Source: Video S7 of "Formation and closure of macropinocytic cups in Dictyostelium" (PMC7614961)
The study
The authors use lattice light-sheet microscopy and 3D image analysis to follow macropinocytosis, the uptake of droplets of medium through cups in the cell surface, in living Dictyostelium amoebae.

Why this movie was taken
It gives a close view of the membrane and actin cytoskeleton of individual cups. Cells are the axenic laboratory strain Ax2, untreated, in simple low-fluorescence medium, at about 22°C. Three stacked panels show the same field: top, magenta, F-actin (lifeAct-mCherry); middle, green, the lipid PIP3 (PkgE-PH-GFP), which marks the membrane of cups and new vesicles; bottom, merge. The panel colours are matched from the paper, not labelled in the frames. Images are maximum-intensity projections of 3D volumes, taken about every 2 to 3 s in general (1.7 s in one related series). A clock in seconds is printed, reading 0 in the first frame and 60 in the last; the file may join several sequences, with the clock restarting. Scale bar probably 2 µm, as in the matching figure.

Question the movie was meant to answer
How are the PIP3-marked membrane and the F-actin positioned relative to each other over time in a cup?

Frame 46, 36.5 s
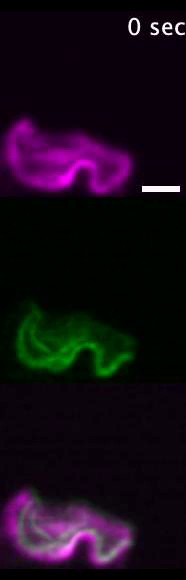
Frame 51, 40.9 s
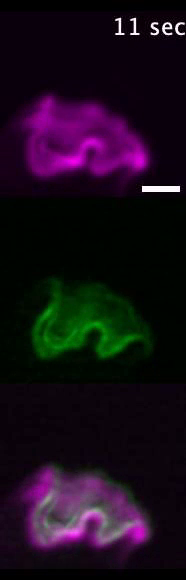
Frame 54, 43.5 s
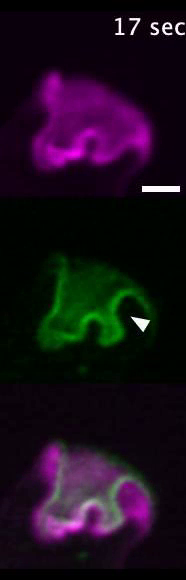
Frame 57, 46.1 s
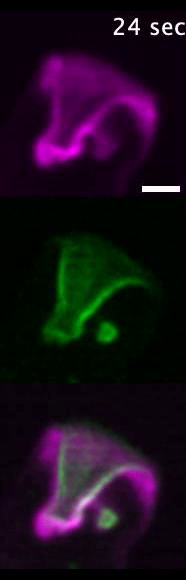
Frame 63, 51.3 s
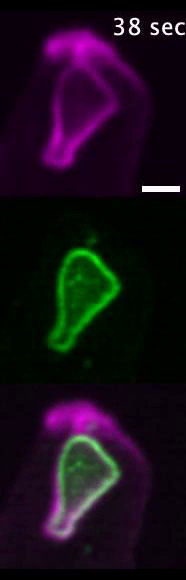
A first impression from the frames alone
Delaminated base bulges into the cup as a rounded arch, like a bleb into the lumen. Seen: between 15 and 17 s on the printed clock the PIP3 membrane does not merely flatten off its F-actin scaffold. It becomes a rounded arch convex toward the cup lumen, with a smooth F-actin signal filling the space behind it. By 20 s its inner side has swung onto the ridge. Known: membrane under tension alone tends to straighten between its anchors, whereas blebs are rounded because cytoplasmic pressure pushes detached membrane away from the cortex. Inference: the arch overshoots a straight chord, so cytoplasmic pressure or actin pushing may add to tension. Topologically this would be a bleb directed into the cup. The notes favour tension alone and do not explain the overshoot. A saddle-shaped tensed sheet could look like this in projection.

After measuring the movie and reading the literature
Peeling cup membrane arches; a bleb is unproven
In one amoeba's drinking cup, as a lobe is pinched off, the cup membrane jumps away from its actin support and briefly looks like a rounded arch, but flat projected images of this single event cannot show whether cell pressure inflated it like a bleb or it simply peeled off under tension.

The test that would decide this, curvature in 3D with cell pressure altered, cannot be run here. The footage is maximum-intensity projections at 2.2-3.1 s per volume of untreated cells, and there is one clear event: 1 of 3 cups in this movie, 0 of 5 other movies, unevenly sampled.

What is seen. A small lobe is about to separate from the cup base. Between 15 and 17 s the PIP3 membrane beside it leaves its F-actin bed, and in frame 54 its outline is a rounded arch: arc/chord 2.24, sagitta about 1.8 um, apex radius about 0.74 um, against 1.16 and 0.45 um one frame earlier. By 20 s the lobe is a separate PIP3 body. The arch relaxes over about 9 s.

Two parts of the first reading need correction. F-actin did not fill in: in that area it was 101 before and 108 after, while PIP3 fell from 44 to 16 and a neighbouring patch kept its PIP3. It then faded to 24, faster than in the neighbouring patch (104 to 69). The area was not motion-corrected. The simplest account is that membrane withdrew from a scaffold that was then dismantled. Second, the right side of the arch is not clearly detached base. In frame 54 it is dim and within about 0.05 um of the outer F-actin half-maximum, so it may be rim membrane; a smaller hook is already there in frames 50-53. The 'overshoot' past a straight chord assumes free membrane along its whole length.

What speaks the other way. Both limbs bow toward the cup by about 0.4 um. Cup lies beyond the upper arch, and in frames 55-56 the line there is 0.24-0.32 um inside the F-actin edge. These keep a pressure bulge open.

Mechanism, untested. Tension alone gives a free sheet zero mean curvature, not a straight profile (established knowledge); a closing neck is a saddle and can look rounded from the side. An F-actin scar, as in Dictyostelium blebs, is expected either way.

The paper prints this arch in Figure 4C and explains delamination by tension; its review repeats that. Curvature and pressure are not taken up in the passages read. Figs S2-S5 were not viewed.

Commitment for this event: tension peeling and neck closure, with rim membrane in projection, about 60%; a pressure contribution about 22%. The event is published; only the bleb question is left, and it is open.

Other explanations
Pressure-inflated bleb into the lumen, acting with tension: about 22%. For: rounded profile with bowed limbs, one-frame onset (about 2.2 s), F-actin left behind and lost within about 9 s, as with the F-actin scar of Dictyostelium blebs (PMC5532237). Against: scar and abrupt release follow equally from tension peeling; right limb not shown to face lumen; 0 of 5 other movies and 0 of 2 other cups show it. Untested: pressure, cytosol entry, 3D curvature. 
Actin pushing the membrane inward: about 12%. Against: F-actin in the area did not rise when the arch formed (101 to 108, then down; a check, area not motion-corrected), and the paper reports no detectable Scar/WAVE at basal closure sites. For: F-actin lines the sheet in frames 55-58, and the lip is advancing. 
Projection of an advancing lip fold with little detachment: about 6%. For: hook already present in frames 50-53. Against: one-frame loss of PIP3 haze over retained F-actin.

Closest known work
Nearest: PMC7614961 (opened): same event in Figure 4C, explained by tension; what is left is only the arch's shape over time and the unasked question of a pressure contribution. 
PMC7616836 (opened passages): review by the same group; membrane 'abruptly' detaches and jumps from the scaffold, tension tends to detach it in negatively curved cups; no bleb idea in passages read. 
PMC5532237 (opened passages): Dictyostelium blebs prefer concave regions where tension aids detachment, leave an F-actin scar, need myosin-II; on the outer surface of cells under agarose, not inside cups. 
PMC8560551 (opened passages): 3D cup model with surface tension, volume constraint and edge protrusion gives closure at the waist; no membrane-actin detachment in passages read. 
PMC12699424 (opened, abstract only): bleb expands to a spherical cap while the old cortex degrades; not in cups. 
PMC9944300 (search result only): inverse blebs in endothelium, opposite direction.

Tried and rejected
Splice or repeated frame: rejected. Misaligned panels: rejected; panel offset 186 px, correlation above 0.99. Sagitta above the foot-to-corner chord as evidence of pressure: not accepted, because in frame 54 the right limb follows the outer F-actin edge, though less closely later. New actin filling the arch: not supported. Repeats looked for; no clear second case outside this cup. Arrows in the movie were masked in the green measurements. Not possible: 3D curvature, pressure, cytosol entry.

